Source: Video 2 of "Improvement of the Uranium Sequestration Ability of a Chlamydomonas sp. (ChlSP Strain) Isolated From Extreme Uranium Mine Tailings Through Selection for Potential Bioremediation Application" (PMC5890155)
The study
The authors isolate a single-celled green alga, Chlamydomonas sp., from acidic, metal-rich tailings ponds at Saelices (Spain), apply artificial selection based on settling speed, and test how its cells handle dissolved uranium.

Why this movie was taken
To watch live cells exposed to uranium; a separate movie is the uranium-free control. The supplement says strain ChlSG in BG-11 with 25 mg/L uranium; the methods say ancestral strain ChlSP switched to filtered mine water just before recording. Wells were coated with poly-L-lysine to limit movement. No stain or reporter is described: red is chlorophyll autofluorescence; blue is the channel the authors assign to uranium fluorescence (emission near 510 nm, excited at 365 nm). Single panel. Methods: three focal planes 5 µm apart, every 10 min for 22 h (results mention 20 h). No clock or scale bar is visible in the frames supplied; identification as the uranium movie rests mainly on file number.

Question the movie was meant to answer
Does the cells' fluorescence, in either colour, change during exposure to uranium, and if so when and in which cells?

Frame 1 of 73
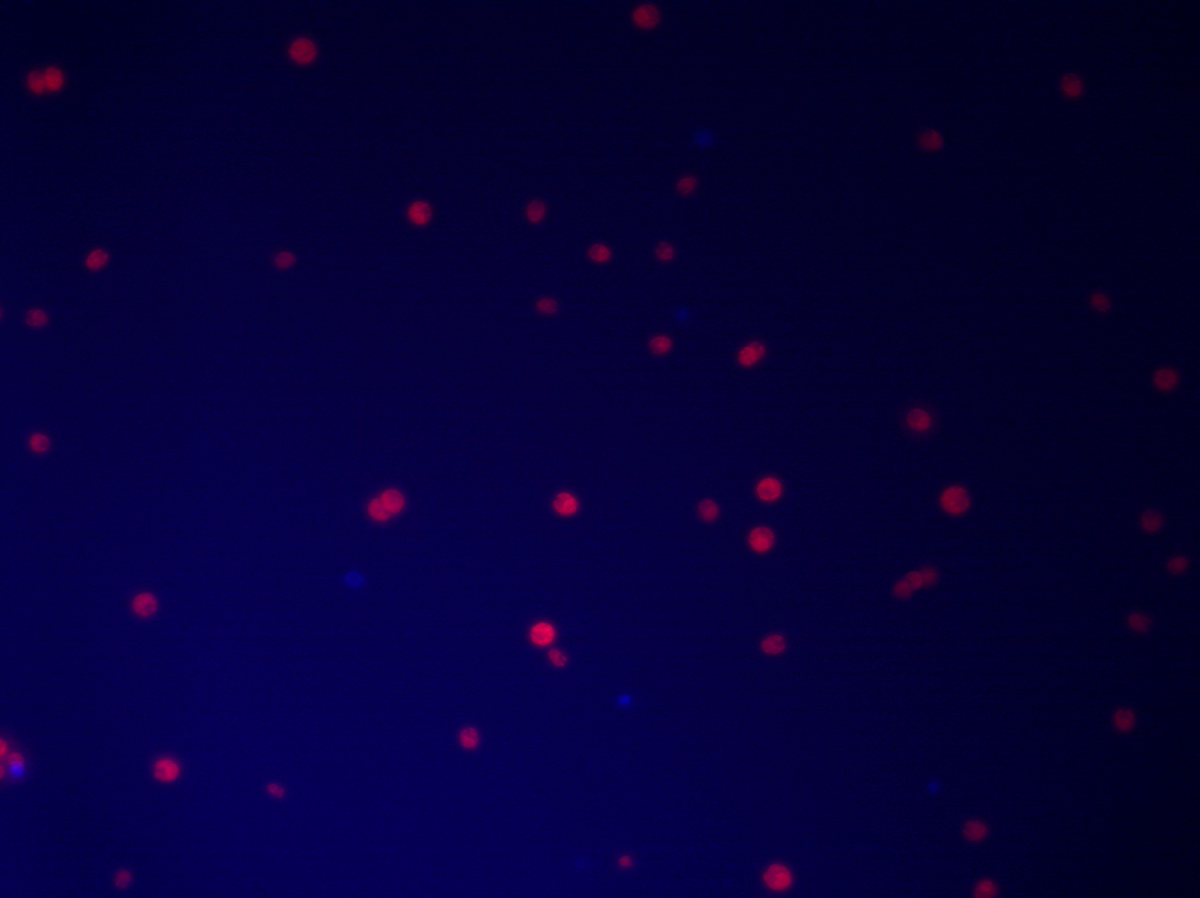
Each Chlamydomonas cell is a walled, single-celled alga whose volume is largely occupied by one cup-shaped chloroplast. The chlorophyll in its thylakoids re-emits a little of the absorbed light, so this autofluorescence reports that pigment is retained, though not that the cell is alive or photosynthesising well. Dissolved uranyl can bind phosphate and carboxyl groups on the wall and, if it gets past the membrane, ligands inside. The experiment asks whether cells gain signal in the uranium-assigned channel, lose chlorophyll, or both, and in what order.

At the start, nearly all cells keep their chlorophyll and show no distinct uranium-channel signal of their own. Darker patches inside several discs fit the parts of the cell that the chloroplast does not fill. Cell size varies, as expected of a population at mixed growth stages, and the few pairs and clusters could be daughters that stayed together or cells that simply stuck.

About seven bodies already emit only in the uranium-assigned channel, one of them against a small cluster of chlorophyll-bearing cells. They are probably dead, bleached cells or debris, but they need not hold uranium: the uranium-free control movie opens with about ten such bodies and a similar diffuse background. This channel therefore also records autofluorescence, and a cell's signal must be judged against its local surroundings and its own past.

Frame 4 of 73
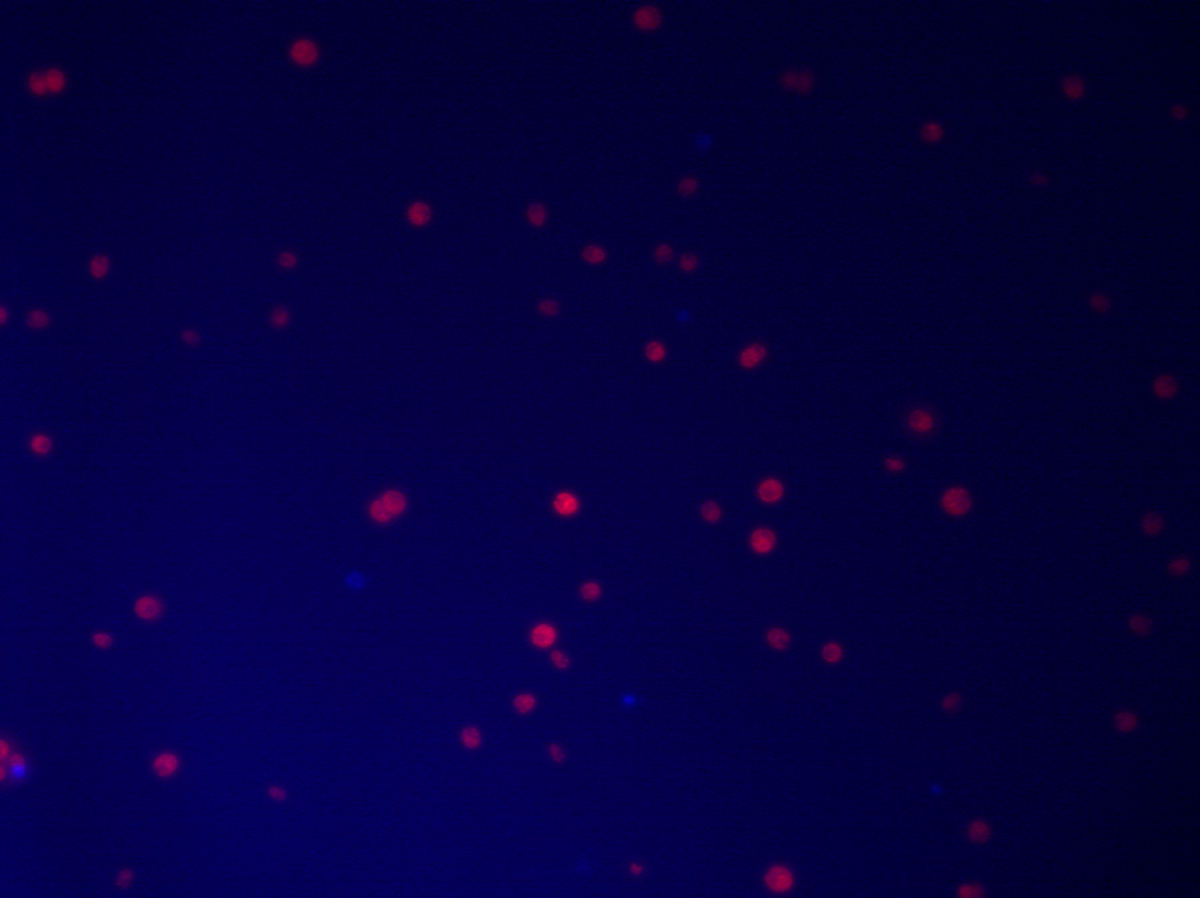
Live Chlamydomonas cells are still reaching and sticking to the coated floor, so the population in view grows without evident division. About ten chlorophyll-bearing cells appear in the first step and a few more by the last. They appear in open spaces rather than beside a shrinking or splitting mother, and most then stay put. They probably settled or swam in on their flagella, which are not visible here, before poly-L-lysine held their negatively charged surfaces.

The row of three chlorophyll-bearing bodies vanishes in the first step, so it was not a firmly attached cluster. It may have been one swimming cell caught in three merged focal planes, or a loose group that left.

The uranium-channel bodies remain the same few, and no chlorophyll-bearing cell visibly gains that signal. Chlorophyll looks slightly weaker in many cells at the end, but this shared, late dip is too small to call pigment loss. Early exposure has therefore produced no clear bleaching or uranium-channel gain in these cells.

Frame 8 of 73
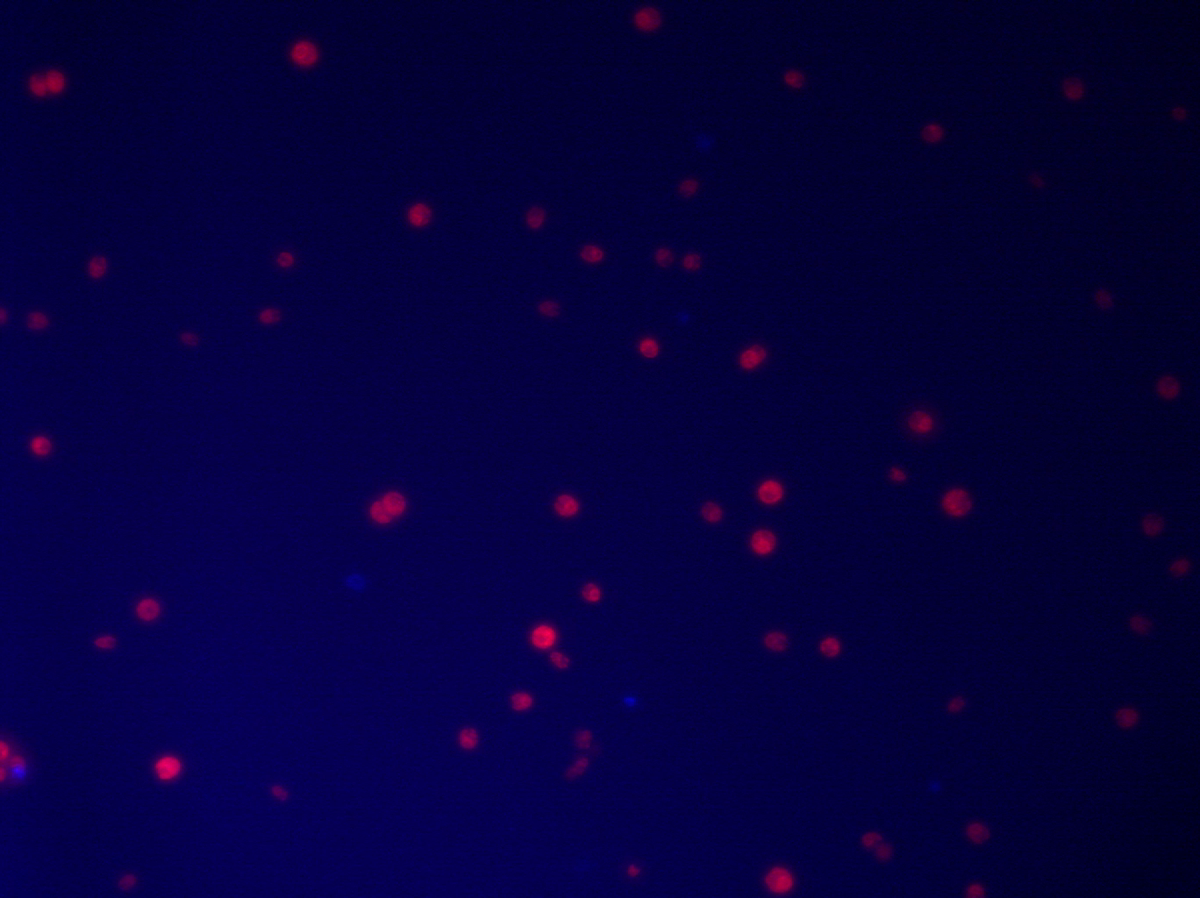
Most cells are keeping their chlorophyll, and the slight shared dip noted earlier has not deepened into bleaching. Two cells change in opposite directions in the last step. One isolated cell at the lower left, near the surviving cluster, brightens by about half, and its uranium-channel signal roughly doubles over its local surroundings in the same step. It is the first pigmented cell to change in that channel. A rise in both signals at once is not pigment loss unmasking something older; weak uranium binding, new autofluorescence or a focus change that lifts both could do it, and persistence would argue against focus. A cell near the middle of the population dims by about a quarter with no uranium-channel gain, so its cup has probably turned, shifted in focus or changed how much light it re-emits.

Many smaller cells still shift or turn by up to about a cell width, whereas most large ones hold their place, so attachment is incomplete. A faint double body resolves into a single cell, which suggests a moving cell recorded twice across merged focal planes. The two pairs that newly appear could therefore be the same effect or new arrivals, and are not evidence of division. The bodies that carry only uranium-channel signal remain the same few.

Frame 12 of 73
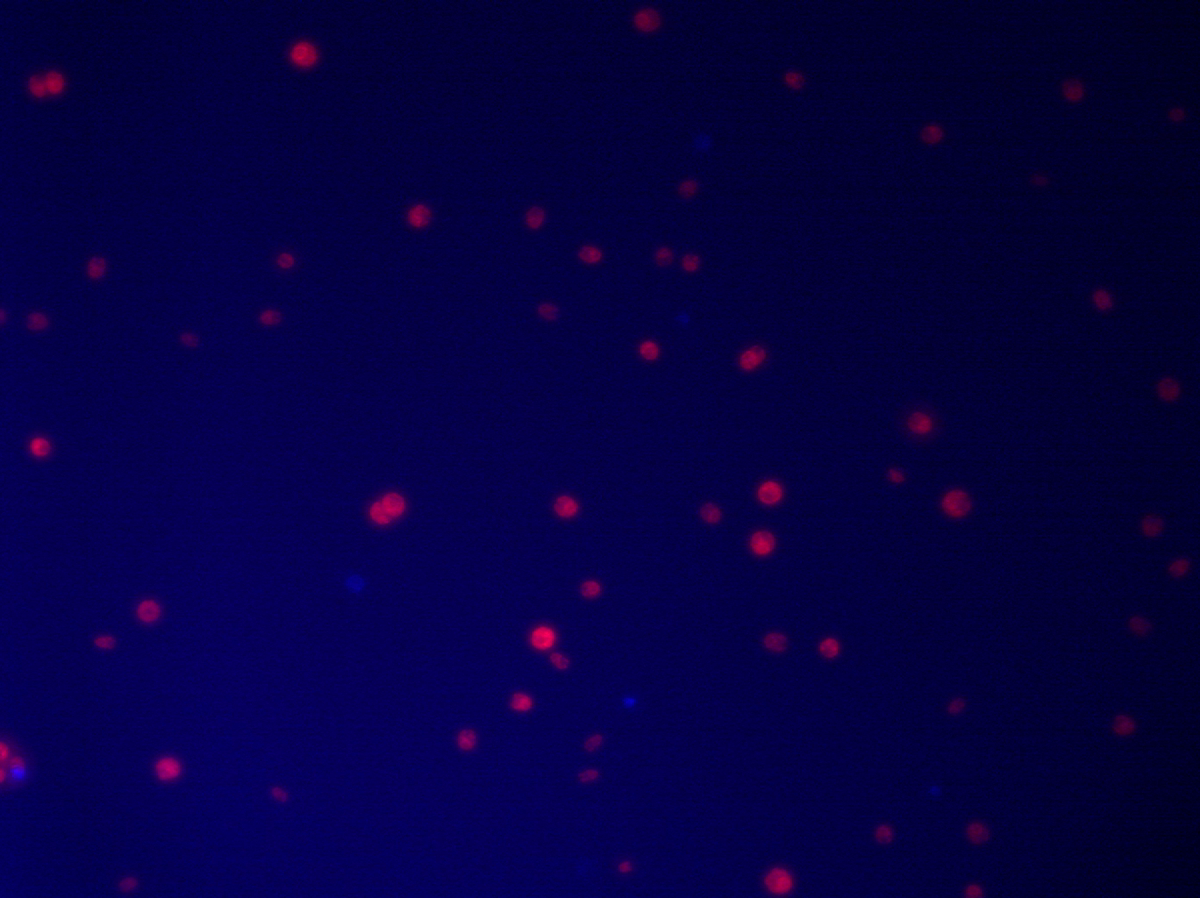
Nearly all chlorophyll-bearing cells are still holding their pigment, but two now carry uranium-channel signal. The isolated lower-left cell has lost the extra chlorophyll signal it gained, and a darker notch shows again in its chloroplast, yet its uranium-channel signal persists at about twice its starting level. A turned or refocused cup would be expected to carry both signals back together, so here the two have separated. A dim cell at the sparse edge of the population then nearly doubles its chlorophyll signal, and a faint uranium-channel signal appears in the same disc. Such changes still strike single cells rather than the population together. Uranium binding and autofluorescence of a failing cell remain equally possible.

The two recently noted pairs turn out differently. One becomes a single cell, supporting the idea of a moving cell recorded twice. The other separates into two distinct bodies that shift together, probably two loosely attached cells, although double recording remains possible. Neither shows a mother cell dividing. Most larger cells stay anchored.

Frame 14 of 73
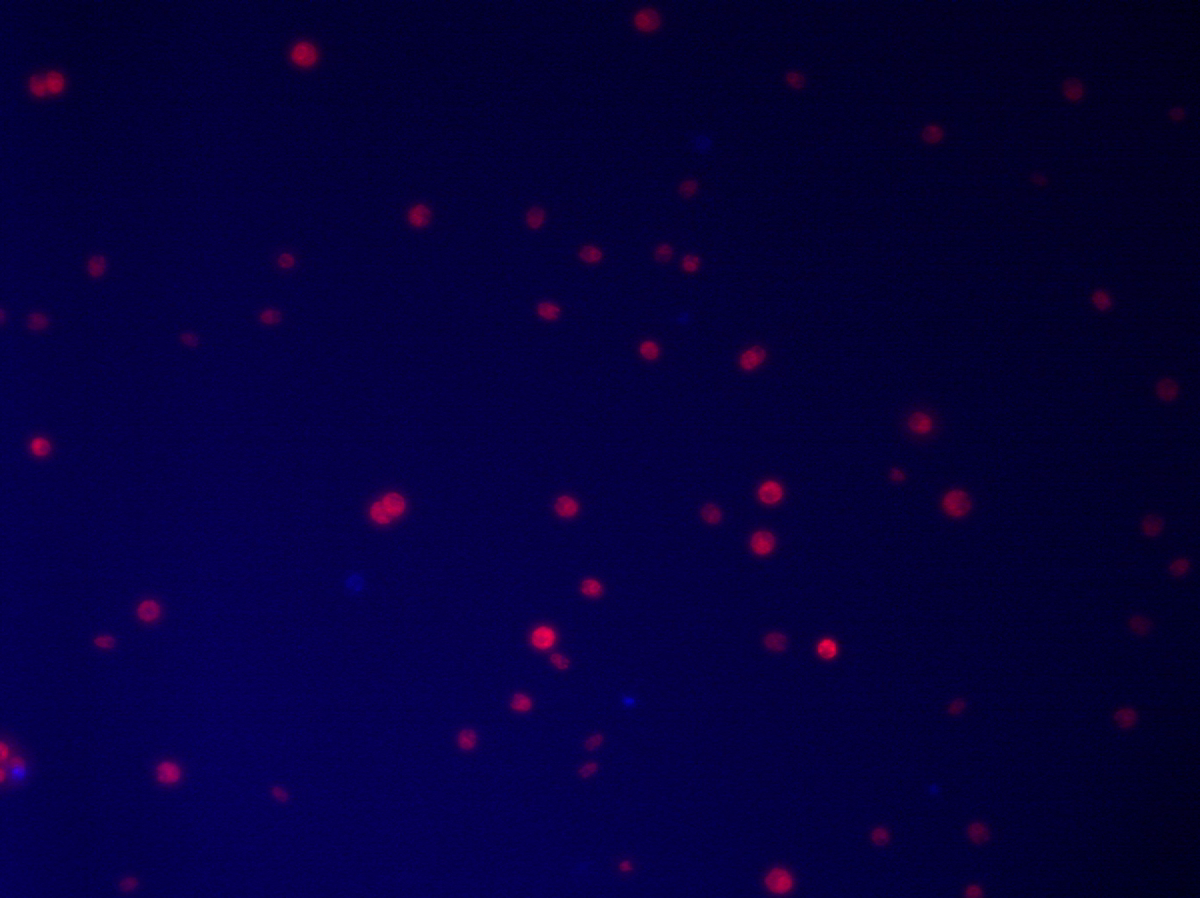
Single cells continue to brighten on their own while the population holds its chlorophyll. One small cell right of centre now glows almost twice as strongly over nearly its whole disc and looks more sharply bounded, having barely moved. A dimmer cell in the upper middle also nearly doubles, from a lower level, while the neighbours of both change little. Chlorophyll is unlikely to be made this selectively, so the cup has turned or shifted in focus, or the chloroplast is re-emitting more of the light it absorbs. In other algae, blocked photosynthetic electron flow can raise that yield, so stress is possible, but nothing here ties these two brightenings to uranium. Later bleaching of these two cells would strengthen that reading; a return to baseline would weaken it.

Neither shows a clear uranium-channel gain, unlike the lower-left cell and the one at the sparse edge, which keep theirs. The lower-left cell's chlorophyll signal goes on slipping as its uranium-channel signal holds. A few small cells still shift by less than a cell width, so they remain loosely held, while most others stay anchored.

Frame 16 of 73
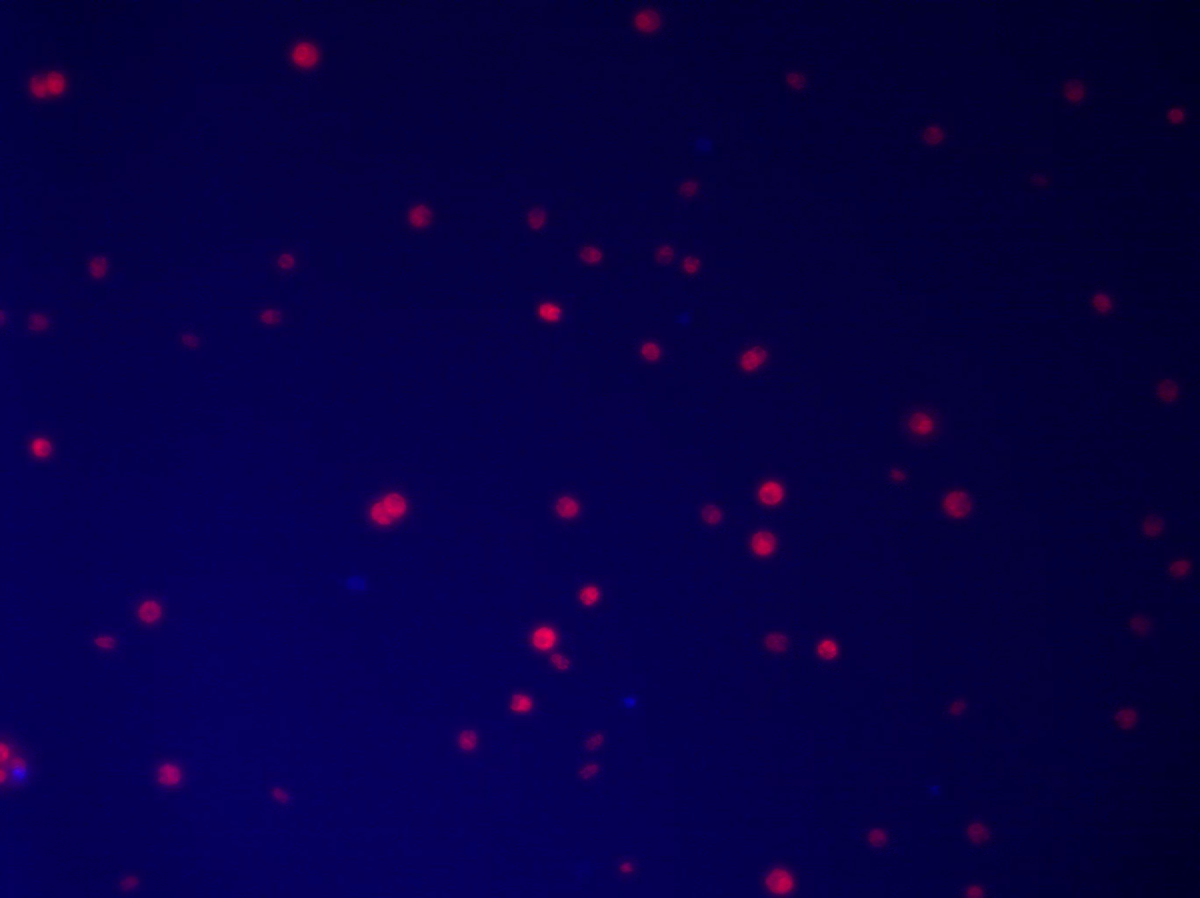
The lower-left cell is losing chlorophyll signal step by step: it has now fallen by about a third from its peak without rebounding, while its uranium-channel signal stays near twice its starting level. It is the one cell so far whose course fits real decline.

The small cell that flared right of centre behaves differently: its chlorophyll signal has dropped part of the way back and darker patches show again inside the disc, although it has hardly moved and gains no uranium-channel signal. A chloroplast cup that turned or shifted in focus, or a change in fluorescence yield, would do this.

Other single cells take their turn. The one above the middle of the population nearly doubles again in place, as a small cell at the far upper right more than doubles. Another, just above the brightest central cell, shifts by only a small part of its width and looks rounder and brighter, so it may have turned a different face of its chloroplast. None of these three gains clear uranium-channel signal, and their neighbours barely change.

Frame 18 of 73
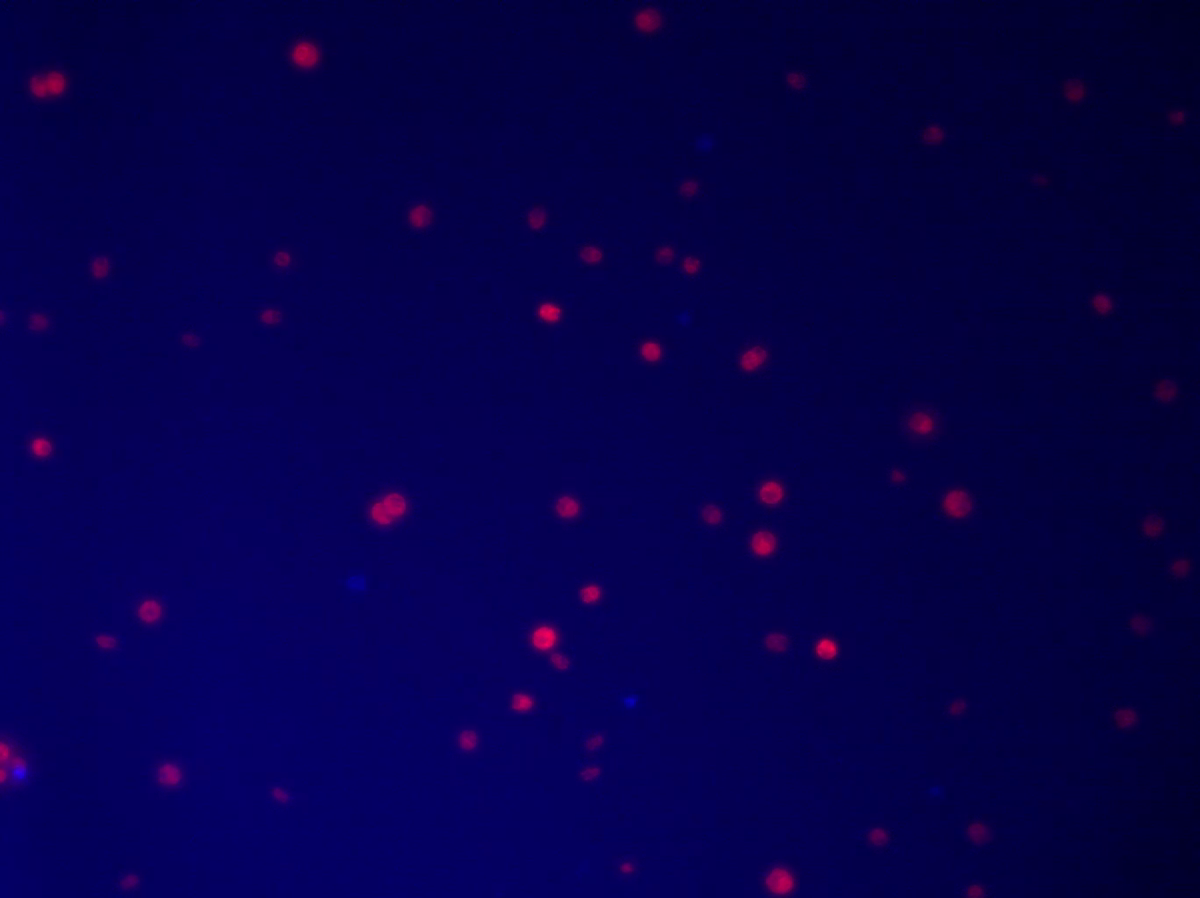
Most of the population is holding steady: the chlorophyll-bearing cells keep their pigment and stay mostly anchored. The lower-left cell is the exception, slipping again to about half of its peak chlorophyll signal while it keeps its uranium-channel signal.

The cell just above the brightest central one, which had recently looked rounder and brighter, now dims and shows a less even disc after barely moving. The small cell at the far upper right also loses much of its recent gain. The small cell right of centre recovers almost all of its flare. In these cells, reversals without uranium-channel gain fit a chloroplast cup turning or shifting in focus, or a brief change in fluorescence yield, rather than bleaching.

Of the two small elongated bodies below centre, the lower one turns slightly while the upper largely keeps its orientation, which favours two loosely held cells over one recorded twice. No further pigmented cell visibly gains uranium-channel signal in this interval.

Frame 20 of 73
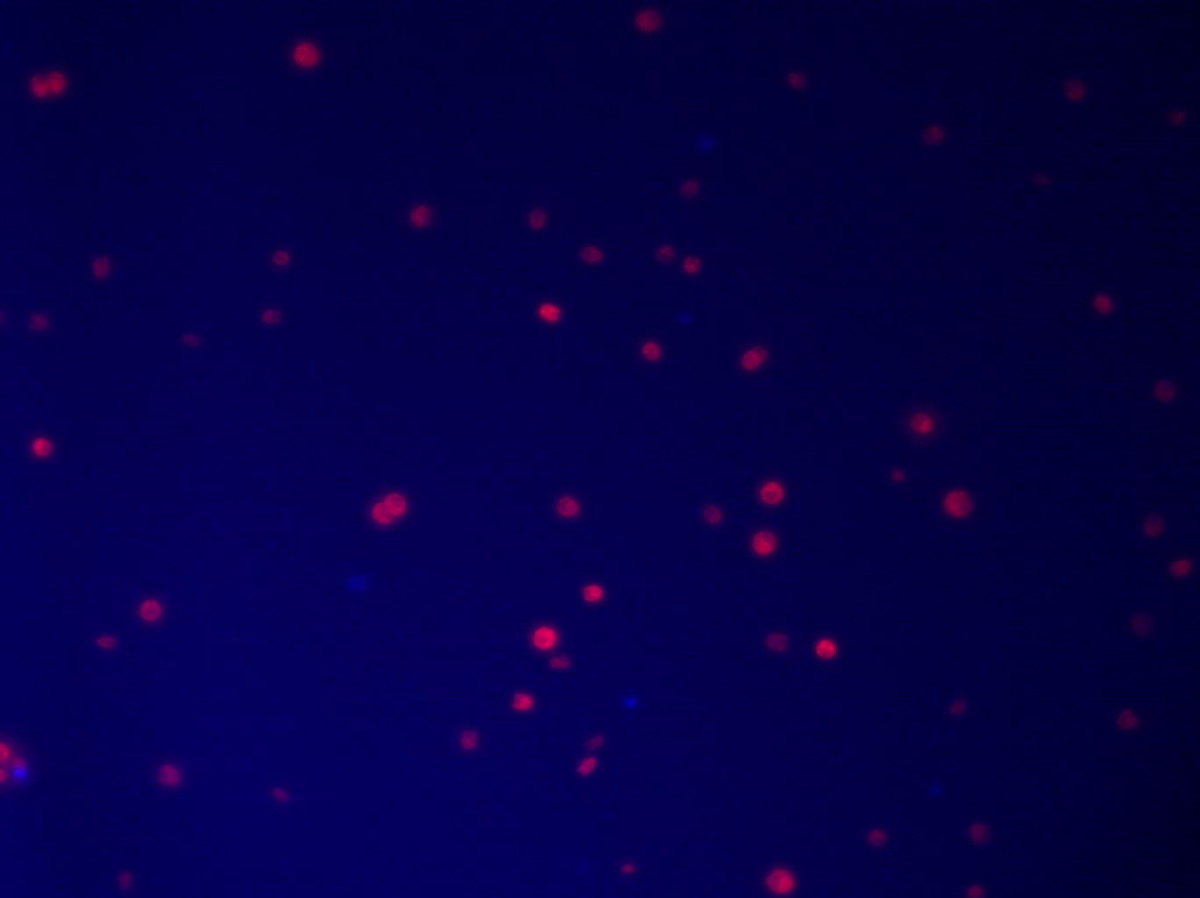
A third pigmented cell gains uranium-channel signal as its chlorophyll brightens. The lower of the two small elongated bodies below centre turns, moves toward its partner and roughly doubles its chlorophyll signal, and a faint uranium-channel signal appears with it, while the partner stays dim and in place. Because it moved, a better focus could lift both signals, so this case is weaker than the anchored ones. Its independence further favours two cells over one recorded twice.

Loosely held cells are still rocking on the coated floor. The cell just above the brightest central one shifts slightly and becomes rounder and brighter again, without uranium-channel gain. Brightness that returns along with a change of position fits a chloroplast cup swinging back to a face seen earlier better than pigment being made, although fluorescence yield could still contribute. A dim cell near the far right edge also brightens with little displacement and no uranium-channel gain.

The lower-left cell keeps fading slowly. Most other cells hold their pigment and position.

